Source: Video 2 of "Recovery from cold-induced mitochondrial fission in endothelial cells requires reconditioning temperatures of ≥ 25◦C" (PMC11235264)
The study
The authors keep confluent cultures of primary porcine aortic endothelial cells at 4 °C for 48 h in Krebs-Henseleit buffer with glucose and the iron chelator deferoxamine, then rewarm them in culture medium to different temperatures. They examine mitochondria, ATP, metabolic activity, monolayer integrity and wound repair, as a model for reconditioning of donor organs.

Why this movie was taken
It is one of the scratch assays. The monolayer was scratched with a sterile tip directly after the cold incubation, then kept for 2 h at 25 °C (reconditioning) and for 18 h at 37 °C (re-culture). A flashing in the movie marks the temperature change. Single panel, phase contrast, 20x objective, no fluorescent marker. The movie opens with a text card; a clock in minutes and a condition label are printed at top left, and the last frame reads 1200 min. A scale bar at lower left appears to read 50 µm, but is hard to read. The frame interval is not stated.

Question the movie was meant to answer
How do the cells at the scratch edges and the scratch area behave during the 25 °C period and during the following 37 °C period?

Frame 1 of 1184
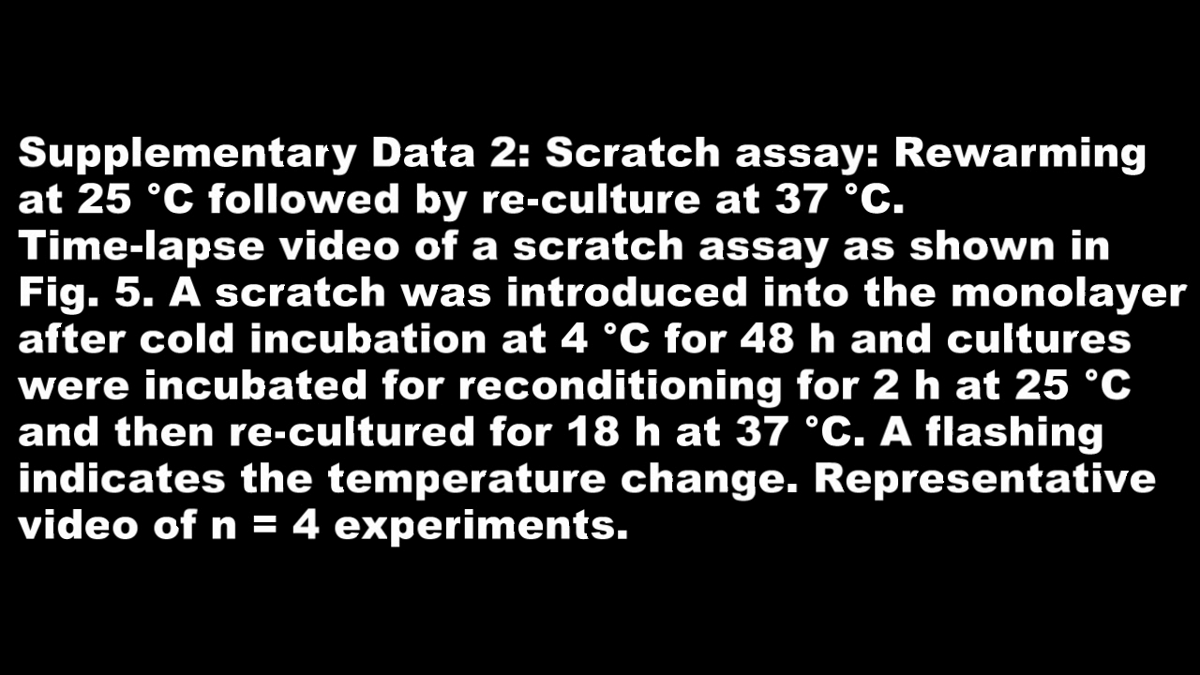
Aortic endothelial cells line the vessel as a single sheet, held together by VE-cadherin junctions and anchored to their matrix by integrins. When a scratch removes neighbours, cells at the free edge normally polarise toward the gap, push out Rac- and Arp2/3-driven lamellipodia, form new adhesions and pull with actomyosin, while cells behind follow through their junctions. Spreading and migration come first; division contributes later. All of this consumes ATP and depends on temperature.

Here the porcine cells have spent 48 h at 4 °C, where ion pumping and metabolism slow, microtubules tend to depolymerise and mitochondria can fragment. Deferoxamine chelates the iron that would otherwise drive oxidative cold injury, so the cells probably survive but must rebuild energy supply and cytoskeleton. The experiment asks how much repair they can manage during 2 h at 25 °C, and what full warmth adds over the next 18 h. Slow edges at 25 °C could reflect temperature alone or lingering cold injury, which this movie by itself cannot separate.

No cells are visible yet: the opening card states only the protocol and that this is representative of four experiments. The state of the monolayer and its wound edges therefore remains unknown.

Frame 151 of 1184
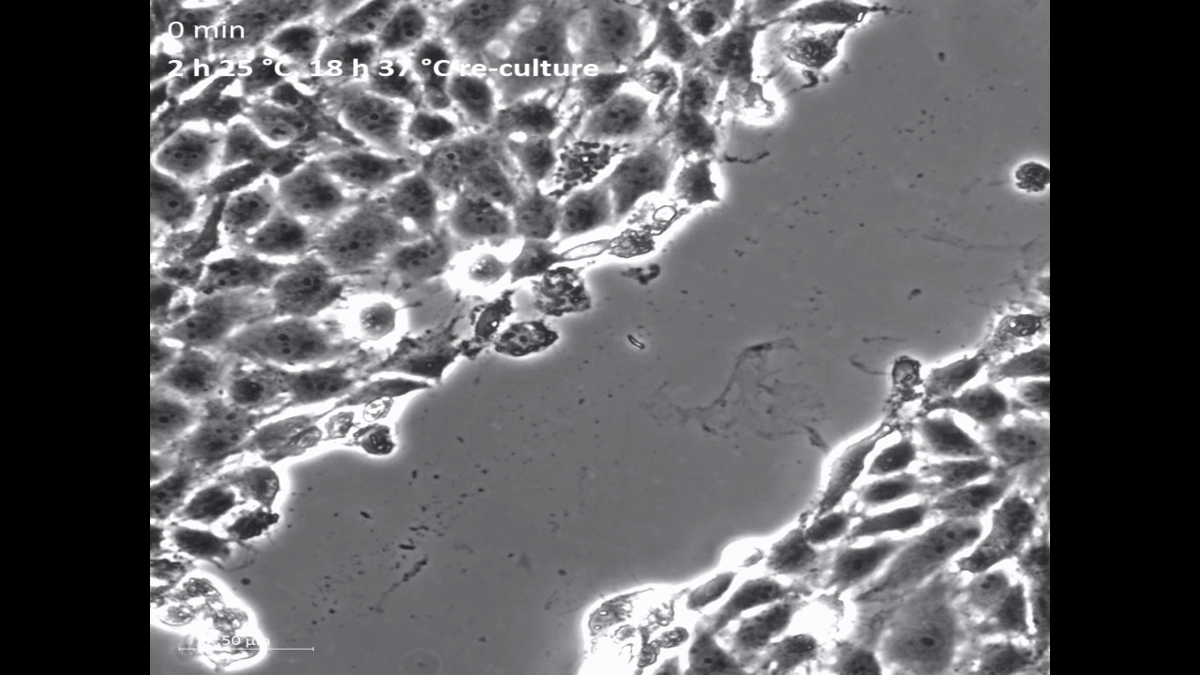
At the start of rewarming, the endothelium is still attached and largely intact as cells, but it looks contracted, and no repair has begun. Behind the wound, most cells keep dark cytoplasm and distinct nuclei with nucleoli, so 48 h in the cold has not caused wholesale lysis. Their bodies are compact and separated by bright seams, with fine strands bridging some of them, suggesting that they have thickened and pulled in their margins. Cold microtubule loss can release GEF-H1 and raise RhoA-driven contractility, a plausible cause here along with low ATP. Phase halos exaggerate the seams, so I cannot say the junctions are truly open.

The scratch has left a lane about four to five cells wide, nearly free of cells but carrying shreds that are probably matrix or cell remnants. Border cells show no broad lamellipodia. Granular, vacuolated cells and peeled-up clumps line both edges, most likely from tip damage, and may obstruct the first migrating cells.

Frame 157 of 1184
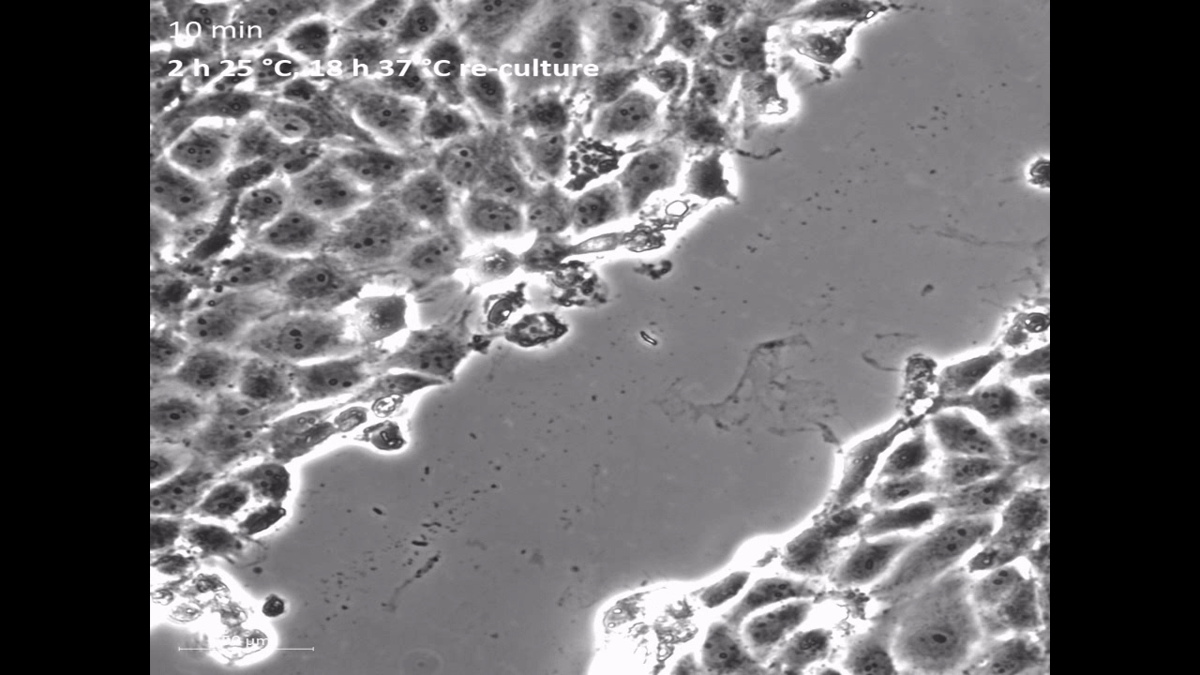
Within ten minutes of rewarming, the endothelial cells relax and flatten again, so the contraction left by the cold is at least partly reversible at 25 °C. Behind the wound, cell bodies thin out and widen, the bright seams between them narrow, and nuclei and nucleoli show through paler cytoplasm. A slight focus change may sharpen the nucleoli, but it cannot explain the wider cell bodies.

Two strongly rounded cells near one wound edge also lose height, and one opens into a polygon, but they are more than contracted. Each lacks nucleoli and carries a cluster of bright specks in place of a nucleus, as condensed chromosomes would look, so both are probably in mitosis. These endothelial cells have no intact microtubules after 48 h at 4 °C (PMC8802553), and unattached chromosomes block anaphase (PMC6155330), so the cold may be what halted them.

The fast flattening fits existing parts being put back to work rather than new protein synthesis. Regrowing microtubules can recapture GEF-H1, probably easing RhoA-driven tension while actin pushes margins outward, so the cells must have some usable ATP.

Repair has not begun: once stage drift is discounted, the lane is as wide as before, and border cells lack broad lamellipodia.

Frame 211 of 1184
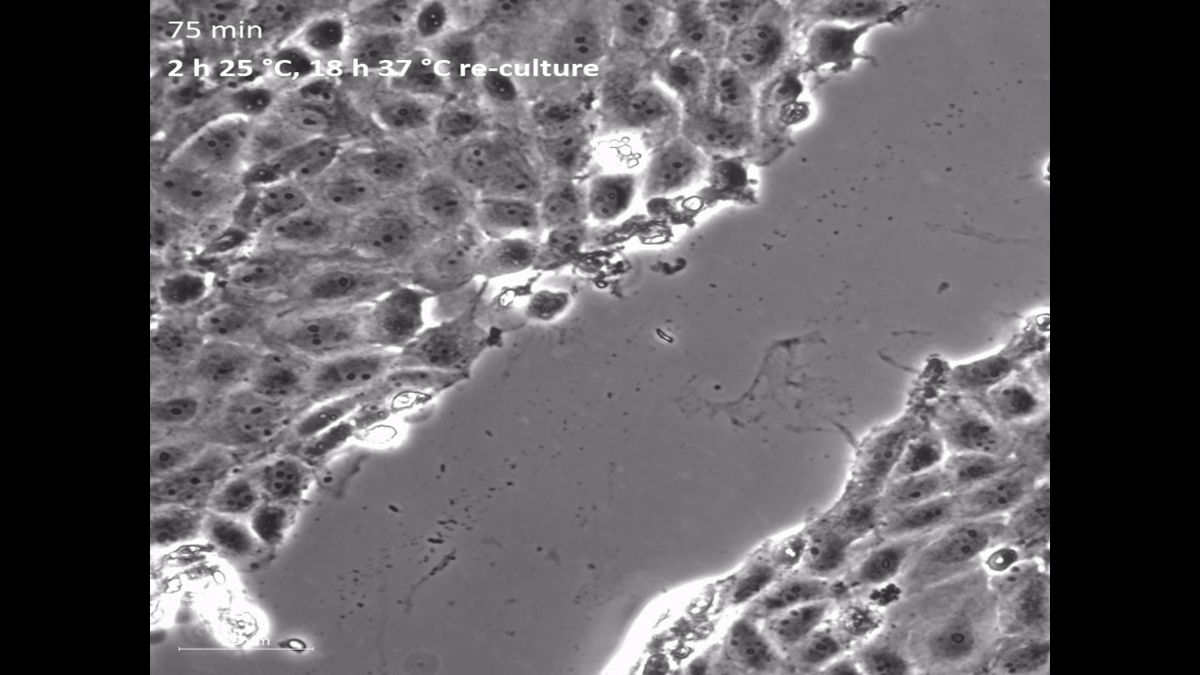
Over this hour at 25 °C the endothelium keeps flattening and closing its internal seams, while individual cells near the wound either recover or fail. Away from the edge on both sides, cytoplasm becomes paler and cell borders narrower, consistent with continued cytoskeletal recovery and junctional contact, though phase contrast cannot show barrier function.

One border cell fills with large bright vacuoles at 15 to 30 min, then clears them by about 50 min and remains spread. It probably took in fluid through tip-induced membrane damage, osmotic imbalance or macropinocytosis, and still had the energy to reverse it. A granular cell a row or two behind the edge instead rounds up into persistent bright blebs, probably dying, while its neighbour thickens and darkens.

The two probable mitotic cells stay compact, still without nucleoli and with scattered bright specks, so an hour at 25 °C has not carried them into anaphase.

The first protrusion is local: beside a vacuolated border cell, a small thin fringe appears by 45 to 60 min and persists. Allowing for drift, the lane has not narrowed and no broad lamellipodia lead into it, so shape recovery and a little actin-driven spreading proceed at 25 °C without appreciable collective migration.

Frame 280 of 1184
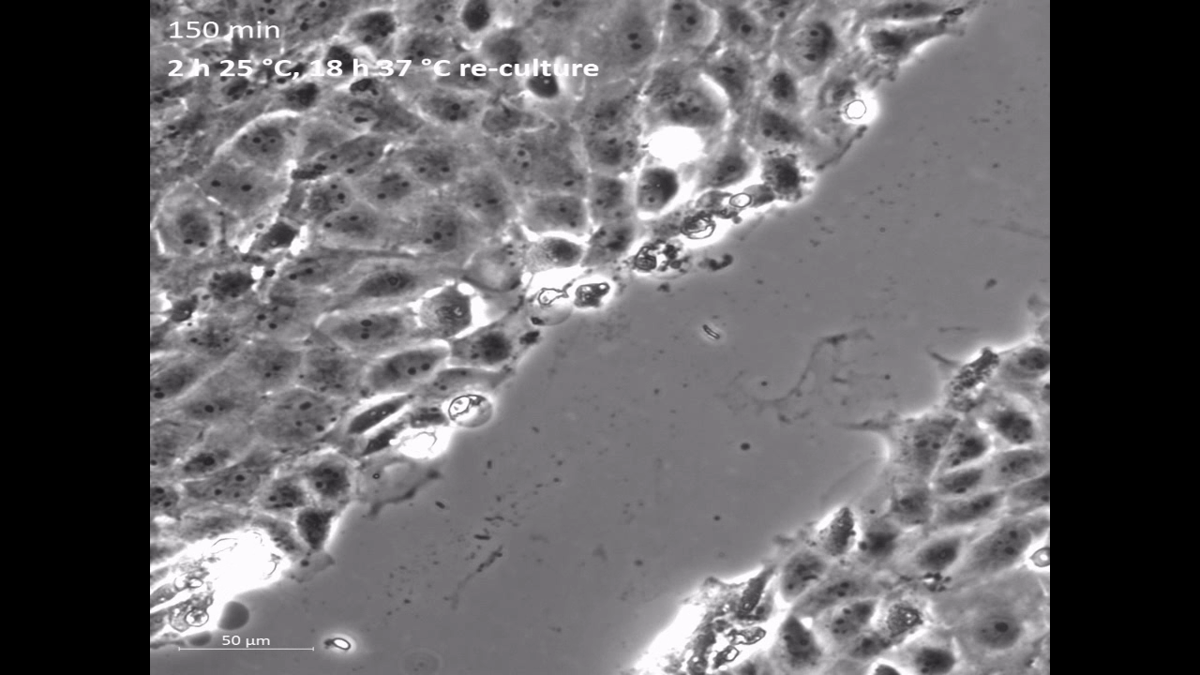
The endothelium protrudes into the wound while still at 25 °C, and the switch to 37 °C at 120 min has not yet clearly speeded it up. The fringe beside the vacuolated border cell broadens from 75 min into a flat sheet that already has a dark rim by 110 to 115 min, so it is probably a lamella. A compact border cell also holds out a small, thin veil from about 85 to 95 min. Between 115 and 150 min the sheet gains only a few micrometres. Actin assembly and substrate contact are therefore possible at 25 °C; warmth should speed polymerisation, adhesion turnover and ATP supply, but half an hour is too short to show it. The opposite edge advances only a few micrometres, and lane area is unchanged, so this is protrusion rather than sheet migration.

The two probable mitotic cells remain compact, without nucleoli and with no chromosome separation.

Damaged cells take another course. The blebbing cell becomes a smooth, bright sphere, a vacuolated border cell rounds up, and translucent blisters swell from the edges, probably through failed volume control or membrane-cortex detachment. Their remains still obstruct parts of the front. Tip injury and cold damage cannot be told apart here.

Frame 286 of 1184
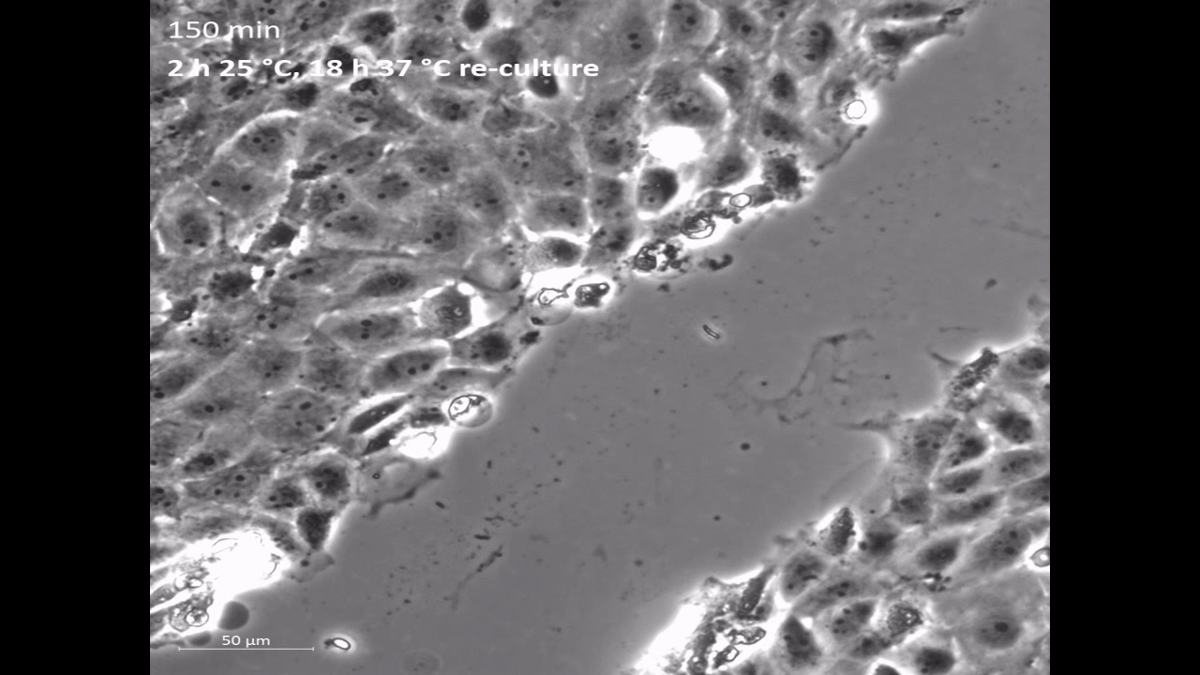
The endothelium shows no change here: the clock still reads 150 min and every cell, blister and thin process sits where it was, so these frames most likely repeat one recorded image. The pause therefore says nothing about whether protrusion has stalled at 37 °C, and the cells are only 30 min into full warmth.

The held view does show how uneven the restart is. On the opposite edge, one flattened border cell sends a thin, tapered process into the lane beside a smoothly curved free margin. Such concave margins often mark tension between adhesion points, probably carried here by actomyosin, but the process could also be a trailing attachment left by the scratch. Its granular neighbour and the vacuolated cells across the lane show no comparable extension.

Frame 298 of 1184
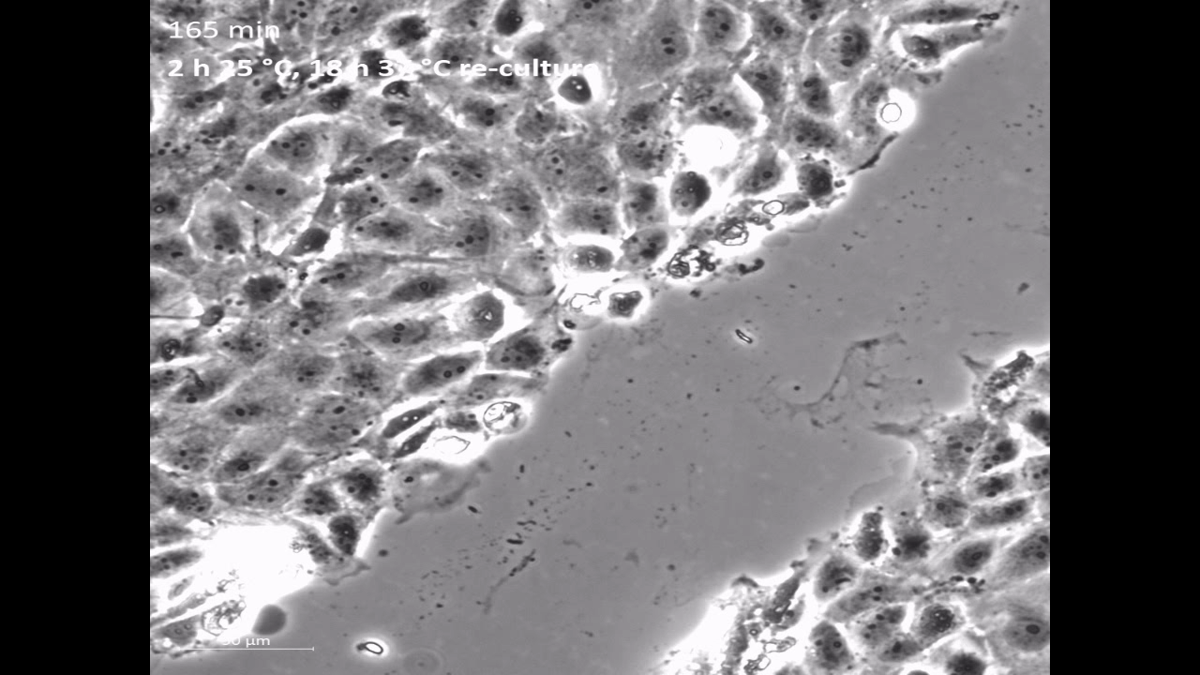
In the first 45 minutes at 37 °C, the two probable mitotic cells near the wound begin to gather their chromosomes. Both have lacked nucleoli since rewarming began. Between 145 and 155 min the scattered specks in one cell collect into a bright ring and then a short bar; in the other they draw into bright clumps. This fits a spindle that is working again and lining up chromosomes, although microtubules are not visible here. Their halos also strengthen, but part of that is refocusing and a brighter field, which affect all cells.

Other cells near the wound keep nucleoli and remain interphase. A granular cell flanking the concave bay on the opposite edge draws in and gains a halo, probably because actomyosin tension now exceeds weak adhesion. Beside it, a faint thin margin enters the bay below the tapered process, as expected if a new lamella spreads between adhesions.

The earlier veil and sheet persist with only slight growth. The lane is barely narrower, so protrusion has not yet become sheet movement.

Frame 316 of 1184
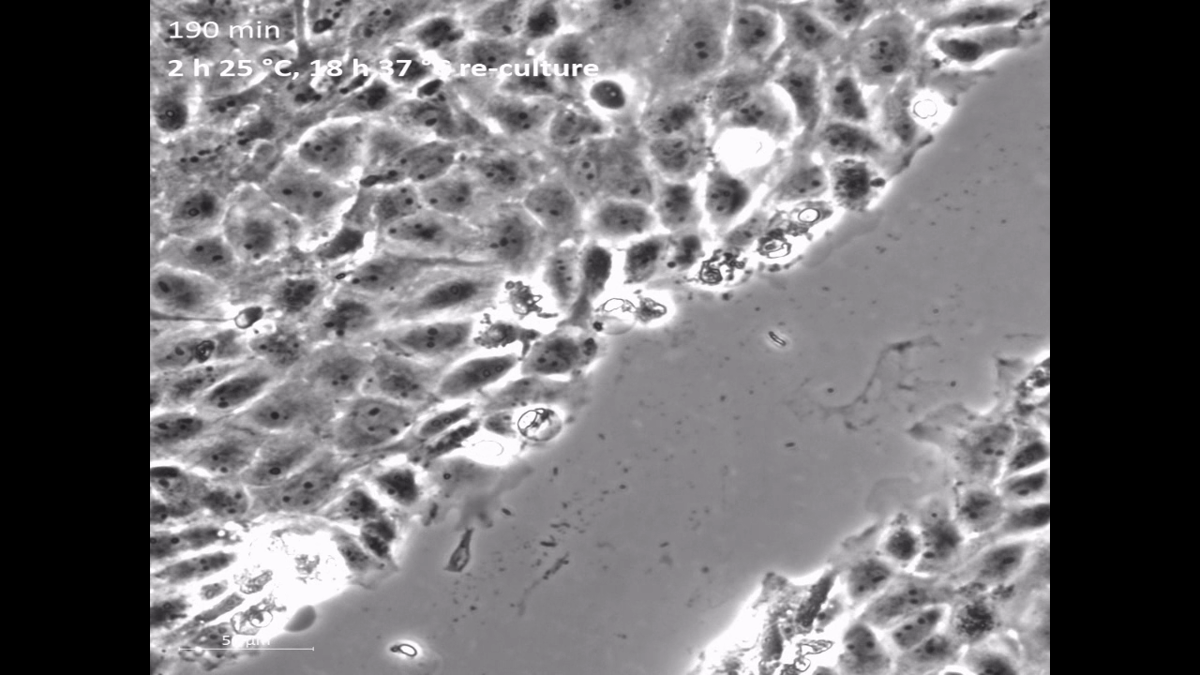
The endothelium completes two divisions near the wound within about 70 minutes of reaching 37 °C. The mitotic cell just behind the edge carries paired bright chromosome masses at opposite ends by 170 min and is two blebbing daughters by 180 min. The second shows two parallel bars at 180 min, further apart at 185 min, and two ragged, blebbing halves by 190 min. Such blebbing is typical of cytokinesis and mitotic exit, when cortical tension is high.

The spindle and contractile ring therefore work again. Both cells were already rounded and without nucleoli at 0 min, so they probably entered mitosis before or early in storage and were held there, rather than entering because of the wound. Unattached kinetochores keep the checkpoint on (PMC6155330), and microtubules are lost in these cells at 4 °C (PMC8802553). Two hours at 25 °C did not bring anaphase; about 50 minutes at 37 °C did, although time since rewarming also differs.

One daughter of the first division already stretches a tapered foot toward the gap. Across the lane, the thin lamella in the concave bay has spread some 20-30 µm, but the wound as a whole is hardly narrower.

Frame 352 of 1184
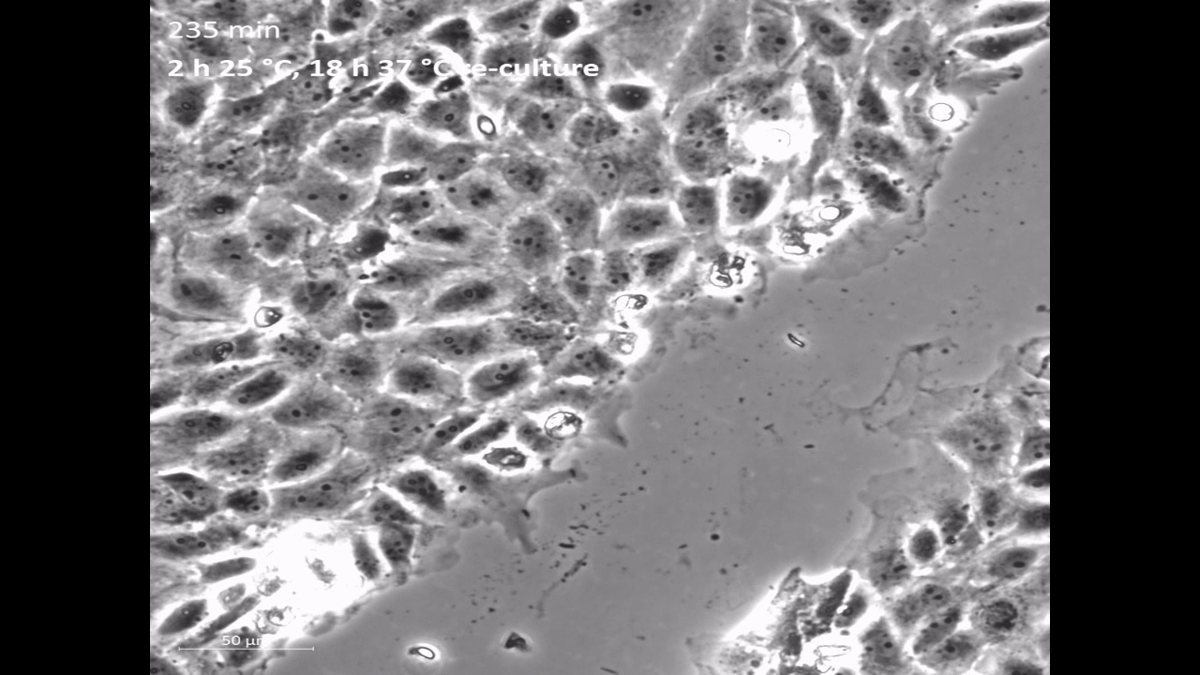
The endothelium now switches to broad lamellipodial spreading along the wound. Outside the opposite bay, only scattered fringes can be made out at 205 min, but thin, ragged-rimmed sheets emerge from several border cells by 220 min and line much of the longer visible edge by 235 min. Softer focus from 190 to 225 min hides thin rims, so the onset is probably less abrupt than it looks. The largest reach some 20-30 µm into the lane, and the lamella in the opposite bay also widens. Nuclei behind them hardly advance once drift is discounted, so the front is spreading before the sheet follows. Rac/Arp2/3-driven actin assembly with new matrix adhesions probably underlies this, helped by recovering ATP supply at 37 °C, although time since injury contributes too.

Lamellae emerge past or beneath the vacuolated clumps, so my concern that these would obstruct the front looks overstated.

The divided cells reintegrate: the second pair stops blebbing by 205 min, then flattens until nucleoli reappear by 220-235 min, and the first pair also spreads beside it. These daughters therefore rebuild nuclei and re-adhere successfully after cold storage.

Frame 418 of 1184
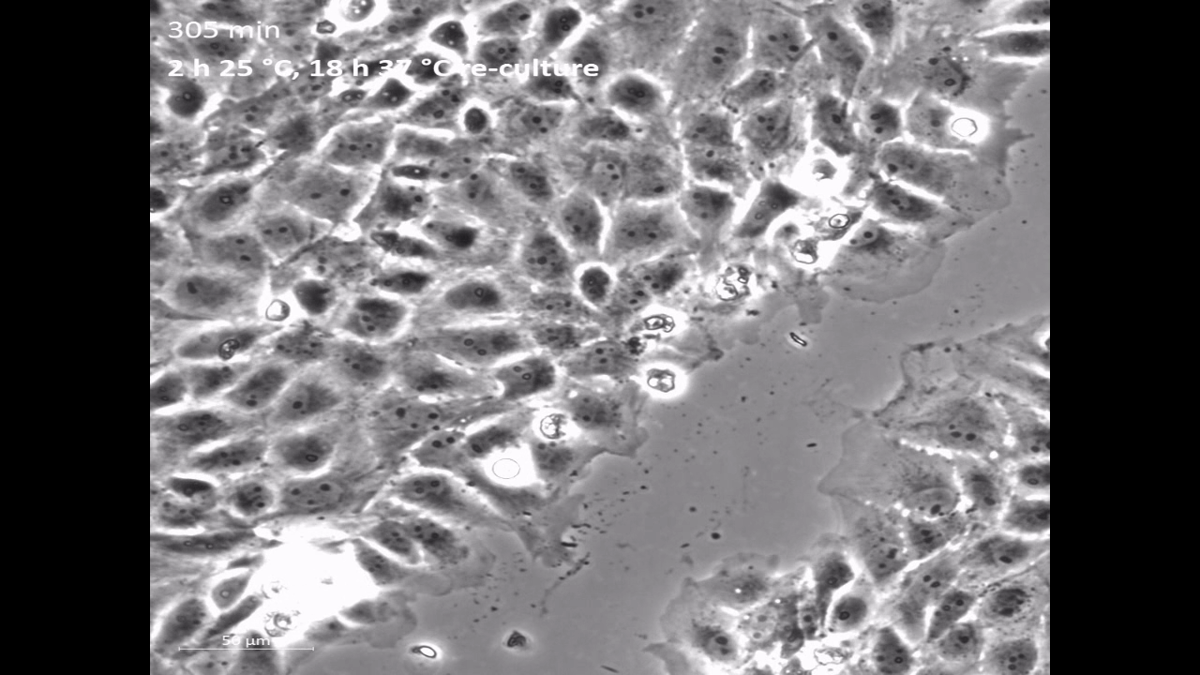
The endothelium now moves from protrusion to cell-body advance. Just behind the broad lamella beyond the upper granular clumps, a flattened nucleus lies near the margin where mostly thin lamella had been. The sheet's rim has gained roughly 15-20 µm in places, measured against debris fixed to the substrate. New adhesions probably now hold firmly enough for actomyosin to pull the bodies forward. Progress is uneven, and some margins scarcely move.

Across the lane, the concave bay fills with spread cells joined by a beaded bright border, which may be a remodelling junction. Part of the spiky, peeled-up clump there opens into flat cells with visible nucleoli and a smooth lamella, so not all of it was dead, although viable cells could have emerged from beneath.

One vacuolated cell travels some 20 µm outward, probably carried by neighbours spreading underneath. Another swells into a bright sphere, consistent with late death. A third cell, behind the edge, progressively rounds up from 255 min; it could be entering mitosis or contracting, as no chromosome separation is visible.

